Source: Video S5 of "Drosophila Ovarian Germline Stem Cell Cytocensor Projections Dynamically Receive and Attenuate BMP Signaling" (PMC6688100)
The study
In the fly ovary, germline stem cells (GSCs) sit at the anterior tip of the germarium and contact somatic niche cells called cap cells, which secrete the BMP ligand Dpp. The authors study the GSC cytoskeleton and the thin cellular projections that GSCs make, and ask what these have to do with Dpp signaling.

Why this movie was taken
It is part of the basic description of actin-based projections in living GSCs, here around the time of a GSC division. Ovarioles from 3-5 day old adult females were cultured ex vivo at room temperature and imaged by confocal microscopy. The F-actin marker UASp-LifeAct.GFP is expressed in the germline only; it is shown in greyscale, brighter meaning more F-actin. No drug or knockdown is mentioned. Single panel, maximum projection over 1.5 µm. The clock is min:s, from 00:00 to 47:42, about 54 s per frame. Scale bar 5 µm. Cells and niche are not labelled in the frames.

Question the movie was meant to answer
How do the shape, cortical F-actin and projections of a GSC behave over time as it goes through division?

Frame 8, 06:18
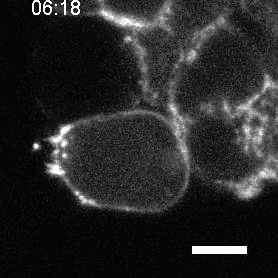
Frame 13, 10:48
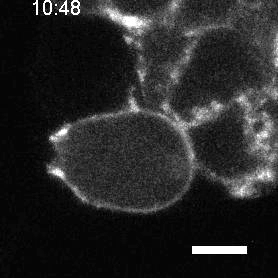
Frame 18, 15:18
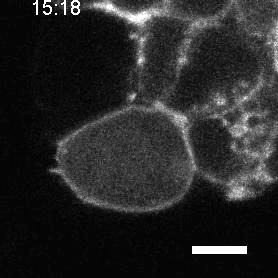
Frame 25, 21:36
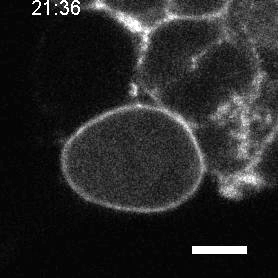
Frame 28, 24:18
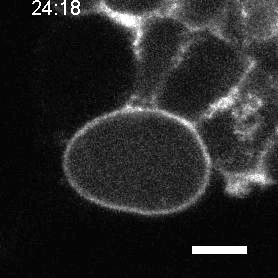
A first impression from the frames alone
Niche-side actin structures are dismantled in order, well before furrowing: projection and puncta, then one patch, then the other through a spike. Seen: the projection tip and the puncta on the face go at about 07:12-09:54. The patch beside the dark cell goes by 13:30, and the opposite patch shrinks to a spike that is gone by about 18:00. The furrow is visible only at 26:06. Inference: the cell may run a pre-mitotic programme that withdraws signal-receiving projections, opening a window of altered Dpp reception around each division. The background does not say that projections are lost before division. The stepwise loss, and the persistence of the patches after the projection has gone, argue against one focus jump but not against slow tilt.

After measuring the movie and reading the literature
Stem cell withdraws niche contacts entering division
In the one division filmed, a fly ovarian stem cell lost the actin-rich projection and patches facing its niche over about nine minutes and regained some niche-side actin afterwards, as the source paper already reports.

The event is real, in one cell and one division. What it cannot show comes first: there is no second division, nuclear or membrane marker, full stack or BMP reporter. Cause, generality and any change in Dpp reception are therefore untested.

The cell begins with a bright projection tip, puncta and two actin patches at the corners of its niche face. The tip goes between 07:12 and 08:06, the puncta by 10:48. The upper patch falls from 95 to 15 units between 11:42 and 12:36; the lower from 89 at 11:42 to 7 at 14:24, leaving a spike. The cortex is then even, and the cell elongates at 25:12 and furrows at 26:06. Niche-side actin is polarised again by about 30-32 min, but the upper patch never regains its strength.

Bleaching and a focus jump are unlikely: mean signal, section area to frame 22 and cortex width are steady. Slow tilt remains possible, since the front edge retracts about 1 µm by frame 27. The order of the two patches is weak: the lag is often one frame or none. Loss of one tip alone is ordinary, as niche-directed projections have a median lifetime of about 5 min.

Loss of the whole niche band is less ordinary. It persisted in 3 of 3 LifeAct movies without a visible stem cell division, about 2 specimens, for 59-98 min: minima of 0.71-0.98 of the start, against 0.30 here. Saturation and depth differ, so this shows persistence only.

As the patches fade, the dim cell centre goes from 0.84 to 1.11 of the posterior cytoplasm. I infer nuclear envelope permeation at about 12-13 min. Against a purely nuclear reading, the cytoplasm rises later too and neighbours brighten slightly at frame 19. Published timing gives about 14:36 instead. Both place patch loss near mitotic entry and tip loss some 4-7 min earlier, so a separate programme well before mitosis is not needed.

The paper already reports this. The video's title says projections collapse prior to mitosis and reform, and Figure S3B shows this cell with patches at 09:54 and none at 18:54. Loss of adhesions before or at mitotic entry is known in cultured cells (abstract). What is left is a description of the order in one cell with an inferred clock. A histone marker and full stacks over many divisions would test it.

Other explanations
1. Slow tilt or z drift moving the niche face out of the slab, about 0.1. For: 1.5 µm projection, no membrane marker, anterior edge moves 0.9-1.0 µm by frame 27, neighbours brighten slightly at frame 19, upper patch never returns at full strength. Against: steady area to frame 22 and cortex width, face still outlined by cortex, and the authors' own reading of this cell. Needs a z-stack; not run.
2. Ordinary filopodium turnover for the tip step alone, about 0.4. Figure 2F gives niche-directed projections a median lifetime of about 5 min with a long tail. It does not explain loss of the whole band, which 3 of 3 control movies kept.
3. A regulated order (projection, puncta, one patch, other patch), about 0.15. The order is seen in one cell; the patch gap is often one frame or none and could reflect how each patch sits in the slab. Needs several divisions; not run.
4. A separate pre-mitotic programme earlier than mitotic entry, about 0.08. Only the tip and puncta go early, by minutes.
5. Bleaching, about 0.02: mean signal is nearly flat and niche actin recovers.
6. Interior rise is mainly probe released from the patches, about 0.4. It would remove the internal clock; the published-timing estimate would remain, subject to temperature.

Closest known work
Nearest: PMC6688100 (opened; figures). Same cell and same claim. Left over: the minute-by-minute order and an inferred mitotic clock, both n = 1.
PMC8489027 (opened): live ovarian GSC mitosis; permeation 0, metaphase 5, anaphase 10.6, telophase 16.9 min. It supplies the clock; passages found do not report projection loss.
PMC6122981 (opened): HeLa and U2OS cells lose adhesion complexes in G2, hours before mitosis; similar in kind, different adhesions, much earlier.
PMC9106588 (not opened, abstract): CDK1-cyclin B1 drives focal adhesion disassembly at mitotic entry.
PMC7941016 (opened): same group's imaging protocol; passages found do not show this.
PMC12415295 (opened): GSC cytonemes in dedifferentiation; passages found do not treat mitotic collapse.
PMC7769618 (opened): testis nanotubes; no mitotic statement found. PMC4586072 could not be opened, so testis nanotube behaviour in mitosis was not checked.

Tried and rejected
- Bleaching or rescaling: mean signal nearly flat to frame 52, falling in frame 53; frame 54 is a faded end frame.
- Repeated frames: frame-to-frame difference never near zero.
- Focus jump: area and cortex width steady. Registration on neighbouring tissue gave an 8-pixel outlier at frame 19; that tissue is moving, so it neither supports nor excludes drift.
- Control ratios as rates: rejected; mmc5 is saturated and depths differ.
- Strict patch order: not accepted.
- Full recovery at the old sites: rejected. Upper-patch excess stays at or below 25 after division against about 159 before; lower peaks at 45 against 109; flank reaches 89, within its earlier range.
- Site reuse: two distances only (0.7 and 0.9 µm), no chance test, so dropped as a claim.
- Contour traces at frames 29-31 follow the dividing cell poorly; the area is not used there, and the 0.58 ratio at frame 29 is less certain.

